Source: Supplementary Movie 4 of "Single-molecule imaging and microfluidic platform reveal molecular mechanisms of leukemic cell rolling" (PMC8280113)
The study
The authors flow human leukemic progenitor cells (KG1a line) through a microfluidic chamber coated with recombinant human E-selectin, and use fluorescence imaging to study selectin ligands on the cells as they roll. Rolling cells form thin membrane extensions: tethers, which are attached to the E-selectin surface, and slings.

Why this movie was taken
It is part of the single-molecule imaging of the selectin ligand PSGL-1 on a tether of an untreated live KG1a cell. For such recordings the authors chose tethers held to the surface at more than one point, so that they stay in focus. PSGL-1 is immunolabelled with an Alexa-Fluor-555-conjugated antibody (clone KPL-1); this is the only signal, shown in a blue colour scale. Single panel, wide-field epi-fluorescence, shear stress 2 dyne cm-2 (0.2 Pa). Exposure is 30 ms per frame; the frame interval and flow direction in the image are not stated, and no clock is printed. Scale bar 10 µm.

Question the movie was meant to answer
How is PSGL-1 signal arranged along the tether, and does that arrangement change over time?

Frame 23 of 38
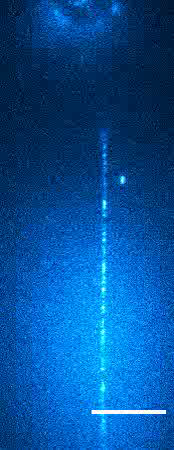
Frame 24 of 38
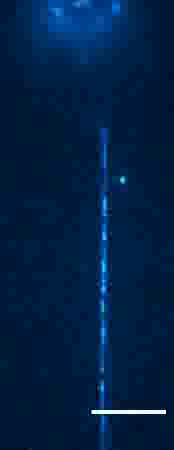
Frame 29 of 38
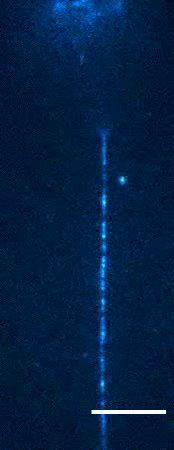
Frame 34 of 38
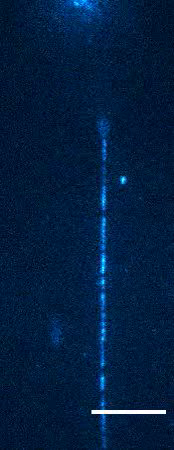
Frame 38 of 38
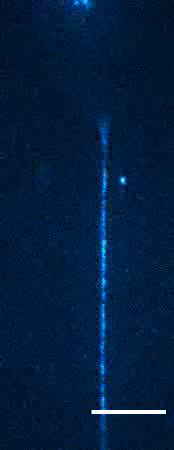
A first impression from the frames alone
Sudden cellward slip of the whole PSGL-1 pattern, possibly with smearing during the exposure. Seen: after slow creep, the notes record a shared jump of about 1.6 µm in the last step. In frame 38 the PSGL-1 spots along the middle have become an almost continuous line, while the surface-bound spot beside the tether stays compact. Inference: the loss of beading may be motion blur along the tube, with the slip occurring partly within the 30 ms exposure. It would then not be PSGL-1 redistribution. A distant E-selectin anchor giving way while others catch the load would produce stick-slip. Caveats: frame 36 is coarsely compressed, frame 37 is not on the contact sheet, this is the last frame, and missing frames cannot be excluded.

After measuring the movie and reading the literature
One sudden slip of a tether toward its cell
Once, in the last step of one movie, a 30-micrometre stretch of a leukemic cell's membrane tether, seen by the labelled molecules on it, slid about 1.6 micrometres toward the cell, while a spot on the surface stayed put and the cell moved less.

Two points go against the first reader. The slip is not shown for the whole visible tether: below the scale bar the pattern stays put between frames 37 and 38 (r 0.97), and my encoding controls do not hide a slip there. And the smear is not supported: frame 36, without a slip, lost similar contrast through compression; spots did not lengthen along the tube; a simulated smear would have been seen, although a 3-5 px blur is not excluded.

The slip itself is real in the file, for one tether and one step of 37. PSGL-1 spots act as marks on a rope. Over rows 150-400 they creep by at most about 2 px per frame, then move together by 11.8 px, about 1.6 um, between frames 37 and 38. All 20 overlapping windows agree within 10-12 px, though one of 10 in a coarser run did not. The match exceeds a randomised null, and the surface spot is still. The same pattern is carried over, so this is not PSGL-1 redistribution.

Missing frames are the main rival. When the pattern has moved this far over normal frames, the cell moved at least 15.5 px in 119 of 122 pairs; the other three fits failed. In the last step the cell moved 2.5-7.5 px in four bands, and a 12 px cell shift survives re-encoding in 4 of 4 controls. So a simple gap is unlikely. But the last cell step was above its usual range in two bands, other registrations gave 9 and 0 px, and there are no timestamps.

What is seen is a tether segment sliding toward the cell by more than the cell moved. Why is untested. A distal anchor giving way is plausible, but no release or re-arrest is visible, the stationary lower segment speaks against a release below the frame unless it is a coding fault, and a single event cannot show stick-slip.

The Movie 5 sling shows no slip in 98 steps. Movie 2 has one related jump of cell and tether ends. The paper shows an anchoring point detaching (Supplementary Fig. 19) and an unremarked length jump (Fig. 6c), but not this slip. Microjumps of about 2 um on tether breakage are known in neutrophils. What is left as new is one tether followed by its own marks through such a slide: a modest new case of a known kind.

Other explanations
1) Missing frames (about 12%). For: last frame, no timestamps; recent creep needs about 10 frames; the drifting blob leaves only a ghost in frame 38 (inconclusive); last cell step is high in 2 of 4 bands. Against: among 122 frame pairs (at least 9 frames apart) whose pattern moved 10-14 px, the cell moved at least 15.5 px in 119; the other 3 fits ran to the search limit (failed). A true 12 px cell shift was recovered as 10.5-13.5 px in 4 of 4 re-encoded runs, so compression like this would not hide it. Registered similarity 0.79-0.81 matches lags of 3-4 frames, not 10 (0.67), though predictive coding can inflate it.
2) Motion smear as the main cause of lost beading (about 10%): see a check.
3) Encoder artefact creating the shift (about 5%): unlikely with 20 of 20 windows and several reference frames, but the sharp change at row 416, a 16-px block boundary, shows coding affects this frame.
4) Stage drift: excluded by the surface spot.
5) Cell microjump carrying the tether rigidly (about 8%): cell moved less than the tether in 4 of 4 bands; -9 px in one registration is against me.
6) PSGL-1 redistribution: not supported; the old pattern is carried over.

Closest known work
PMC4928115 (opened): nearest. Tether breaking in neutrophils on P-selectin gives a forward microjump of the cell (1.7 times the next displacement, n = 22). Same: abrupt release under flow. Differs: 6-10 dyn/cm2, cell tracked, no marks along the tether.
PMC8230032 (opened): review; jumps of about 2 um on anchor-point breakage, tethers can retract. Same size scale; concerns cell motion.
PMC8280113 (source, opened): Supplementary Fig. 19, anchor detaches while another holds; no material displacement.
PMC3656870: abstract in search only, not opened.
Left as new: following marks along one tether through a 1.6 um slide that exceeds the cell's advance, n = 1. Five searches found no such case in open papers.

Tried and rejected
Full-length motion smear. Blob as a clock: inconclusive. Pattern decorrelation as a clock: favours a short gap, confounded by coding. Final-frame encoding anomaly: not seen, but weak, since Movie 6 was loaded every third frame and the cell has left view in Movie 3. Single-band cell registration: inconsistent, replaced by four bands with re-encoding controls. The earlier reading that the whole visible tether slid: narrowed to rows 150-400.

